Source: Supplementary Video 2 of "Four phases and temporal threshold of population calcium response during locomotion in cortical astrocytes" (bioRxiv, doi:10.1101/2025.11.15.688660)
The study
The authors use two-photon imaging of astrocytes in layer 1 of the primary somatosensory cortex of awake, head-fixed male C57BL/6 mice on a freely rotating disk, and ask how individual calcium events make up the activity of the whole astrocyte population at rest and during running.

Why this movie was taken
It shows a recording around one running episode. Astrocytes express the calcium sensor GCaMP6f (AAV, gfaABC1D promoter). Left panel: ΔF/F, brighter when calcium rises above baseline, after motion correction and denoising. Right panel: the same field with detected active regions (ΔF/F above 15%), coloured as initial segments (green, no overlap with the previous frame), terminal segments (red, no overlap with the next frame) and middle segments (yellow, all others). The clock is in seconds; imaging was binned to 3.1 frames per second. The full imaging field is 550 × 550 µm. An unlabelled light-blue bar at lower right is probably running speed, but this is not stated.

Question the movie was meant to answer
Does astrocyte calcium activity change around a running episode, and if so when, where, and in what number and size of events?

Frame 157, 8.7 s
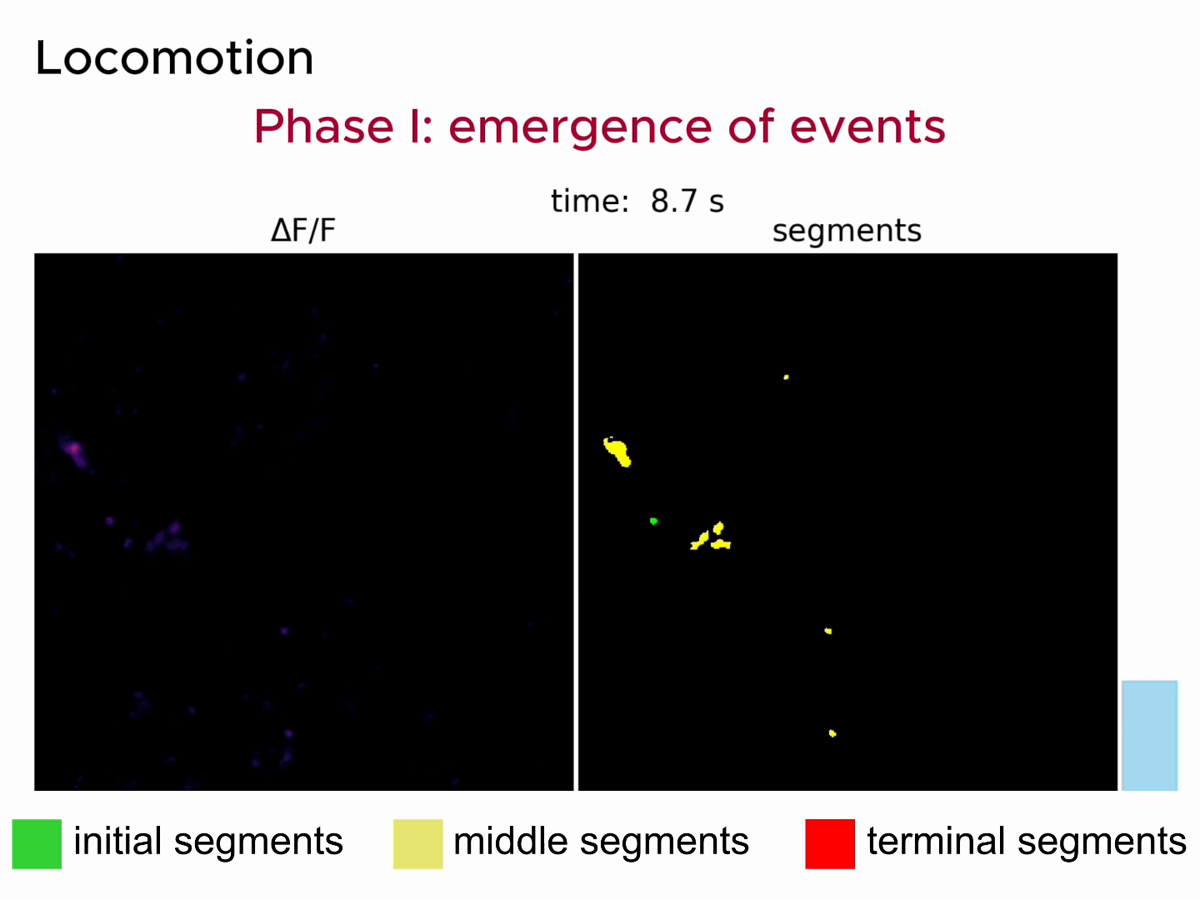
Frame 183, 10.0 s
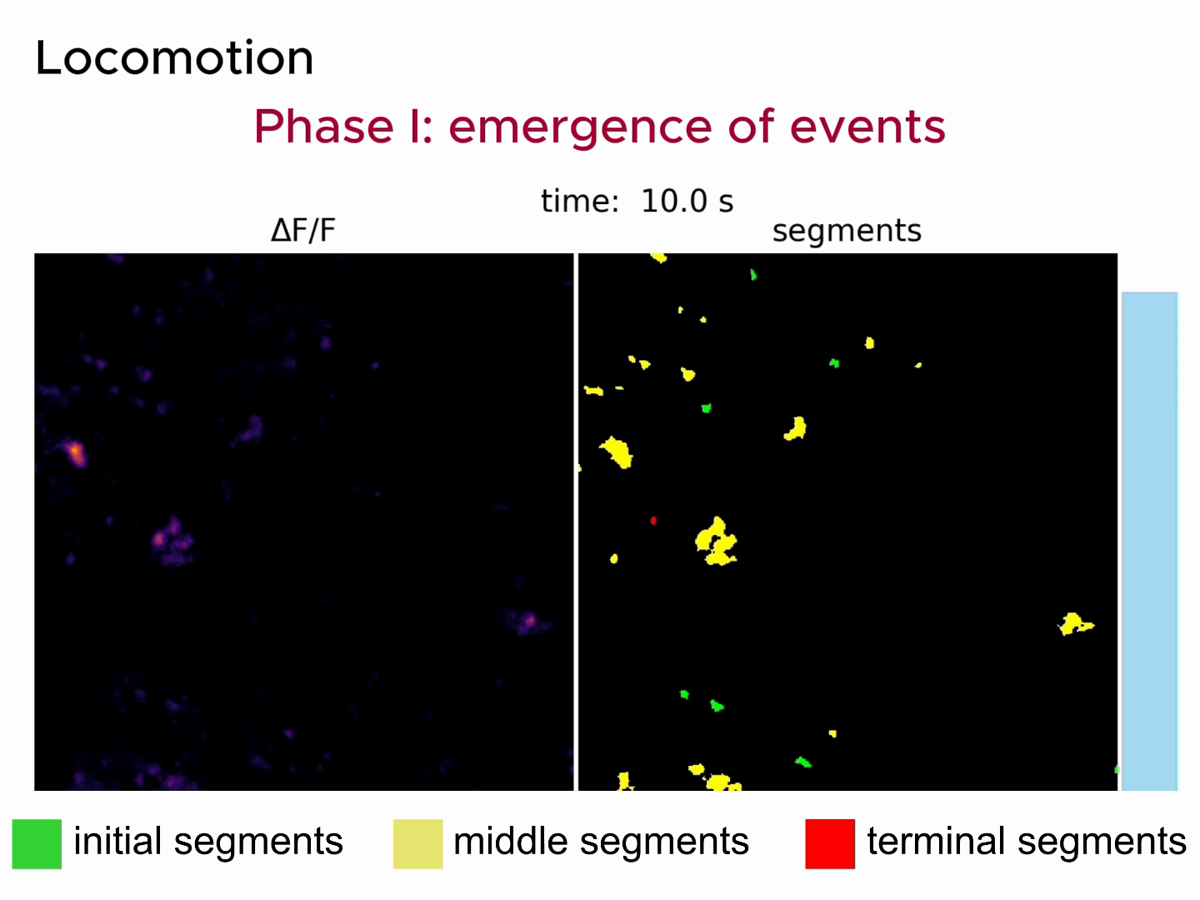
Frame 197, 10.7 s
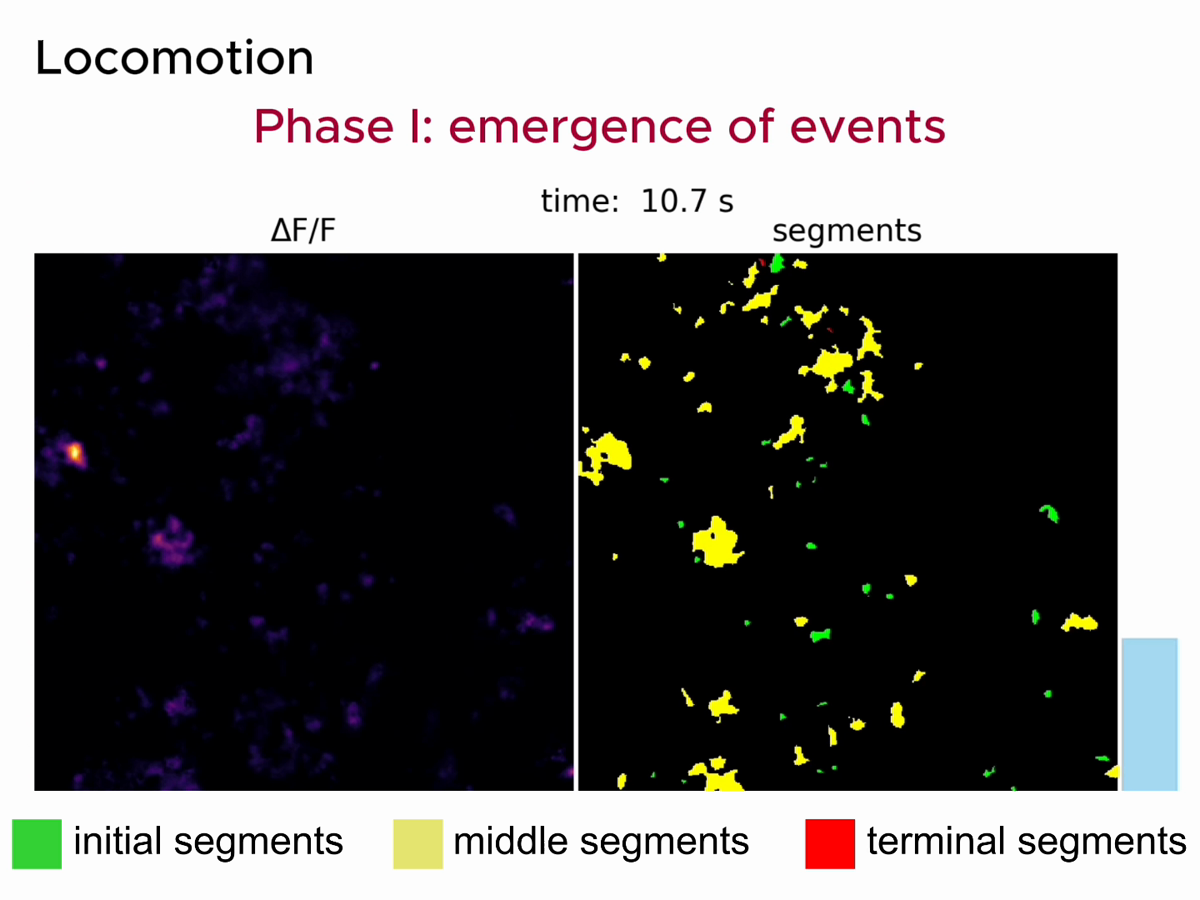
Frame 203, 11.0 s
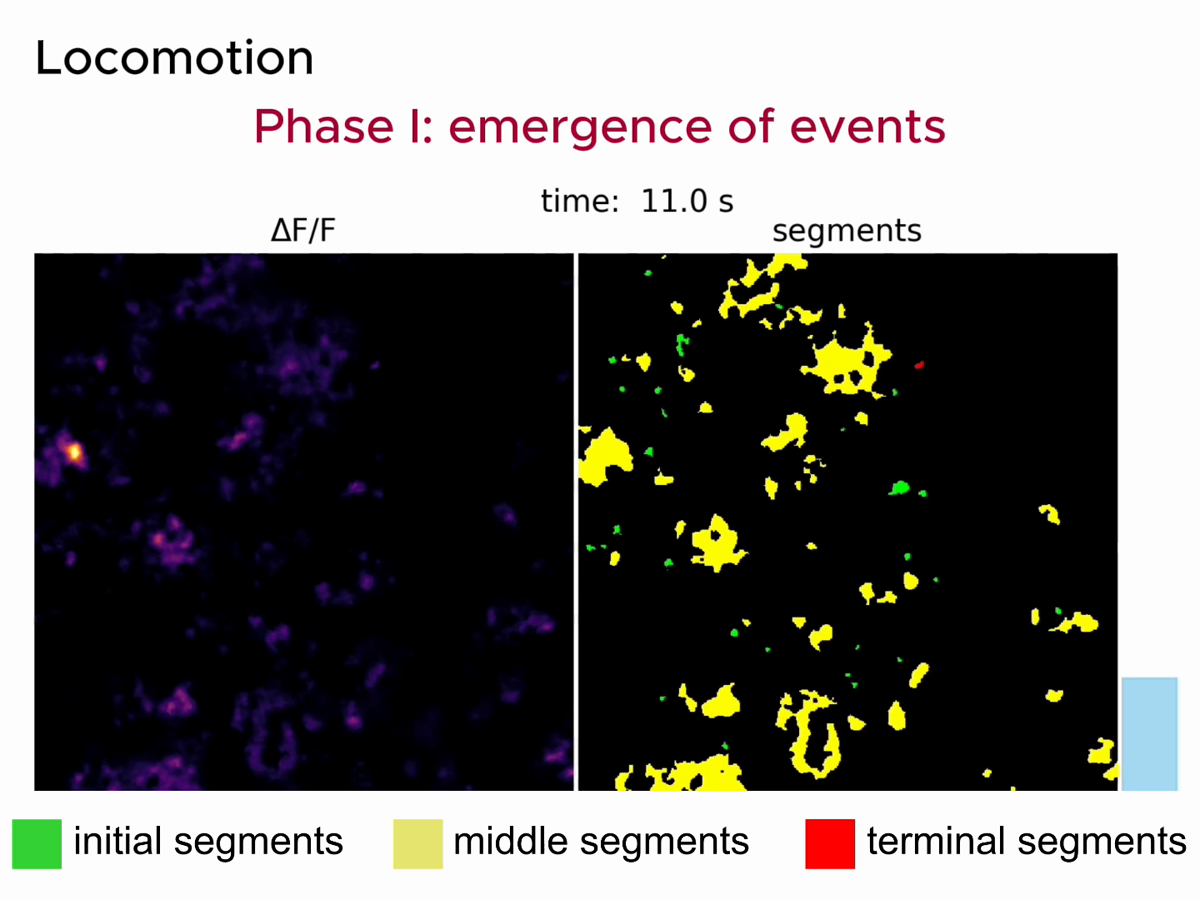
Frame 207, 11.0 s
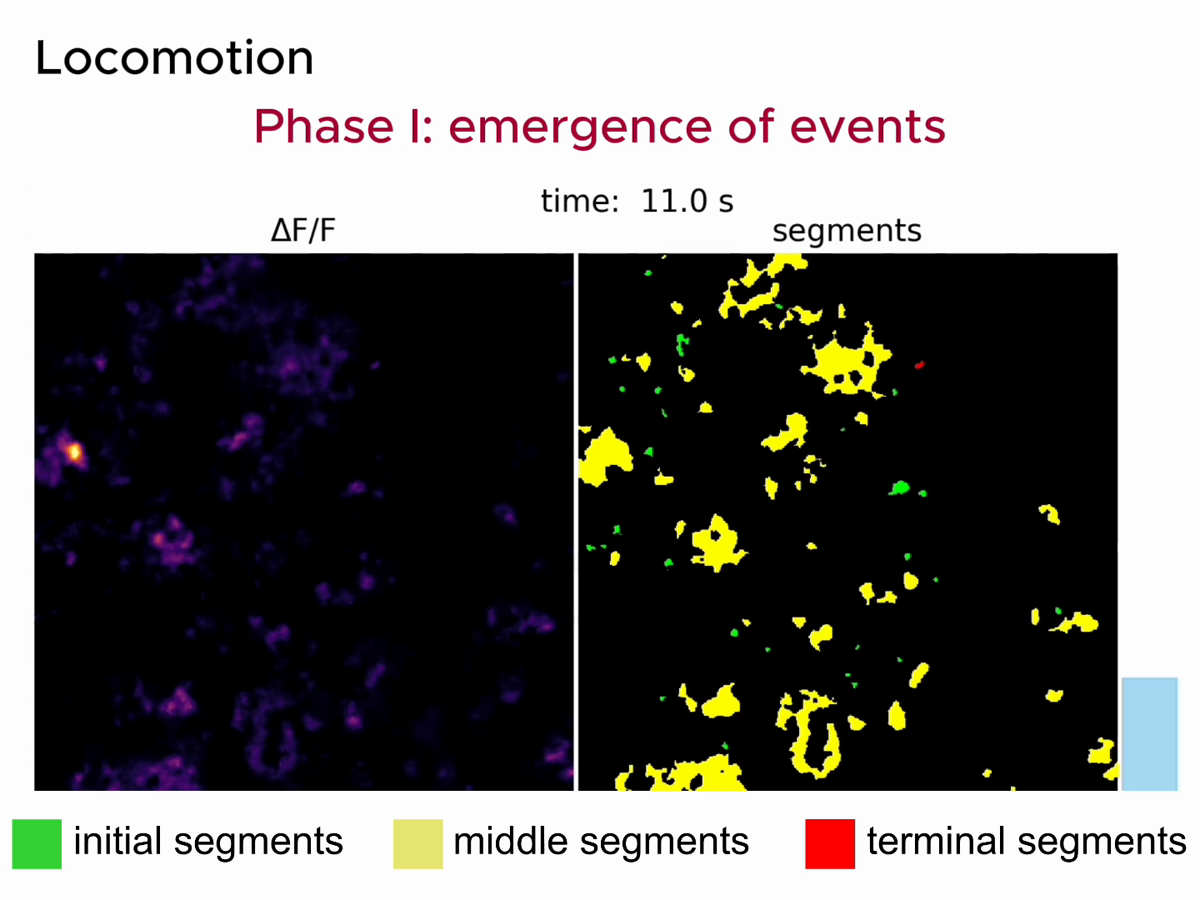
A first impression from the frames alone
Astrocyte tissue does not switch off in the order it switched on; late activity gathers in a column beside the silent band. Seen: the earliest broad event is a hot core at the far field edge (8.7-13.9 s), yet it is already below threshold at 21.3 s. The longest-lived large fragment at 21.3 s lies in the half of the network nearer the silent band. At 24.6 s most regained area lies in two clusters in that same column, while the early edge zone shows only small spots. Onset had almost no directional trend, so the asymmetry mainly arises in the decay. Inference: compartments may differ in clearance, IP3 persistence or receptor desensitisation independently of when they start, so the response carries spatial history. A slow focus or baseline drift is the main rival.

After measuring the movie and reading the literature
Late astrocyte activity mostly marks the strongest spots
In one run, the astrocyte patches still active longest after running were mostly strong responders that had started early (52 of the 58 latest tiles started before the median), and the apparent column of late activity added at most a few tenths of a second beyond that.

When a mouse runs, patches of cortical astrocytes light up, merge and then break apart. The first reader saw that break-up did not mirror build-up: a hot patch at the far edge began first yet was gone by 21.3 s, and late activity sat in a column beside a silent band. Everything here is one run in one field; recurrence, drift against a reference channel, and cause could not be tested.

The column is there. With 42% of the network tiles it holds 59% of active area at 21.3 s and 85% at 24.5 s. But the strip touching the band goes off earliest of six, and the edge patch leaves at the network median. Of the 58 latest-off tiles, 33 are in the column and 25 to its left.

The orders are not unrelated; they are nested. Of those 58 tiles, 52 started before the median and 53 were above the median peak; all 58 of the earliest-off were below it. Tall transients cross a fixed line sooner and stay above it longer. Log peak explains 53% of switch-off time, the column 7%, both 54%.

Amplitude is not the whole story. Pairs matched for peak still favour the column in 125 of 206, by 0.38 s at the median; the adjusted effect is 0.32 s (95% CI 0.01 to 0.66). That interval includes zero for three of six column positions, and the weaker shift test gives p 0.19. Decay constants also vary, 1.7 to 3.0 s, with little relation to peak (-0.15) or onset (0.14), and agree between interleaved halves of the decay (0.81, inflated by denoising). So decay speed does differ locally, as the first reader proposed, but its median is nearly equal in column and left, so it does not make the column. Clearance, IP3 and desensitisation remain untested.

Between 23.5 and 25 s the column reaches 2.8 times the left part, then parity returns by 26.8 s. A few afterburst events are the simplest reading; after removing peak p is 0.09.

The preprint already plots the central fact, apparently for this field: duration and peak both fall with latency (Fig 6c,d), and peak maps recur across runs (r 0.82). No figure I opened maps decay, switch-off or afterburst position; Fig 2 and Extended Data 1, 2, 7 and 8 were not opened. Video 1 shows only weak nesting (rho -0.16) and no link of switch-off with peak (0.05), under saturation.

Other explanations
1. Local differences in decay speed (the first reader's idea). As a real but secondary contributor in this run: about 60%; as the main cause of the column: about 15%. For: tau varies 1.7-3.0 s and is nearly unrelated to onset or peak; adds 7 points of R2; 121 of 206 peak-matched pairs slower in the column. Against: median tau of column and left nearly equal, 2.42 vs 2.43 s and 2.14 vs 2.11 s over 17-21 s. Clearance, IP3 and desensitisation were not tested.

2. Brief new afterburst events that fell in the column: likely for 23.5-25 s (about 60% for that part). For: column/left ratio 1.26 at 22.9 s, 2.83 at 24.8 s, 1.04 at 26.8 s, at mean ΔF/F of only 1-4.5%. Against: excess after removing peak p 0.09, so chance placement and a site preference cannot be separated.

3. Focus or baseline drift: about 10%. For: no red channel in the movie; F0 is a smoothed per-pixel estimate. Against: ratio returns to 1.04, pre-run levels similar (0.34, 0.41). Axial shift not excluded.

4. Saturation: minor; on-off rho is weaker (-0.33) but off vs peak holds (0.69) in the 252 little-saturated tiles.

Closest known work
Nearest: the source preprint 10.1101/2025.11.15.688660 (opened). Same: early-starting pixels are stronger and last longer, apparently in this field. Left over: a patchy decay constant and a possible afterburst site, one run only.
PMC11089000 (passages read): hippocampal astrocytes; each region has a consistent delay, and after 20 Hz locus coeruleus stimulation somatic signals outlast process signals. Same: compartments differ in start and persistence. Differs: region, soma against processes.
PMC10278990 (passages read): S1 running; processes start before somata (4.7 s), somata peak higher (465% vs 170%). No decay map in the passages read.
PMC10290529 (not opened): commentary on PMC10278990.

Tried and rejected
- Continuous distance to band: off rho -0.14, tau 0.03; no gradient.
- Box traces and late/pre-run maps in a check were wrong (8-bit overflow); redone in a check.
- Late activity as a memory of onset: late ΔF/F at 23.5-25.5 s vs onset rho -0.51, but -0.02 after removing peak.
- My own first conclusion that decay is uniform: withdrawn. Equal medians hid a real spread in tau.
- The spatial shift test is weak: planted 1 s delay p 0.068, 2 s p 0.029.
- Video 1: off vs resting brightness 0.40, tau patchy, no lateral shift at 0.1 px; peaks saturate, so amplitude cannot be corrected.

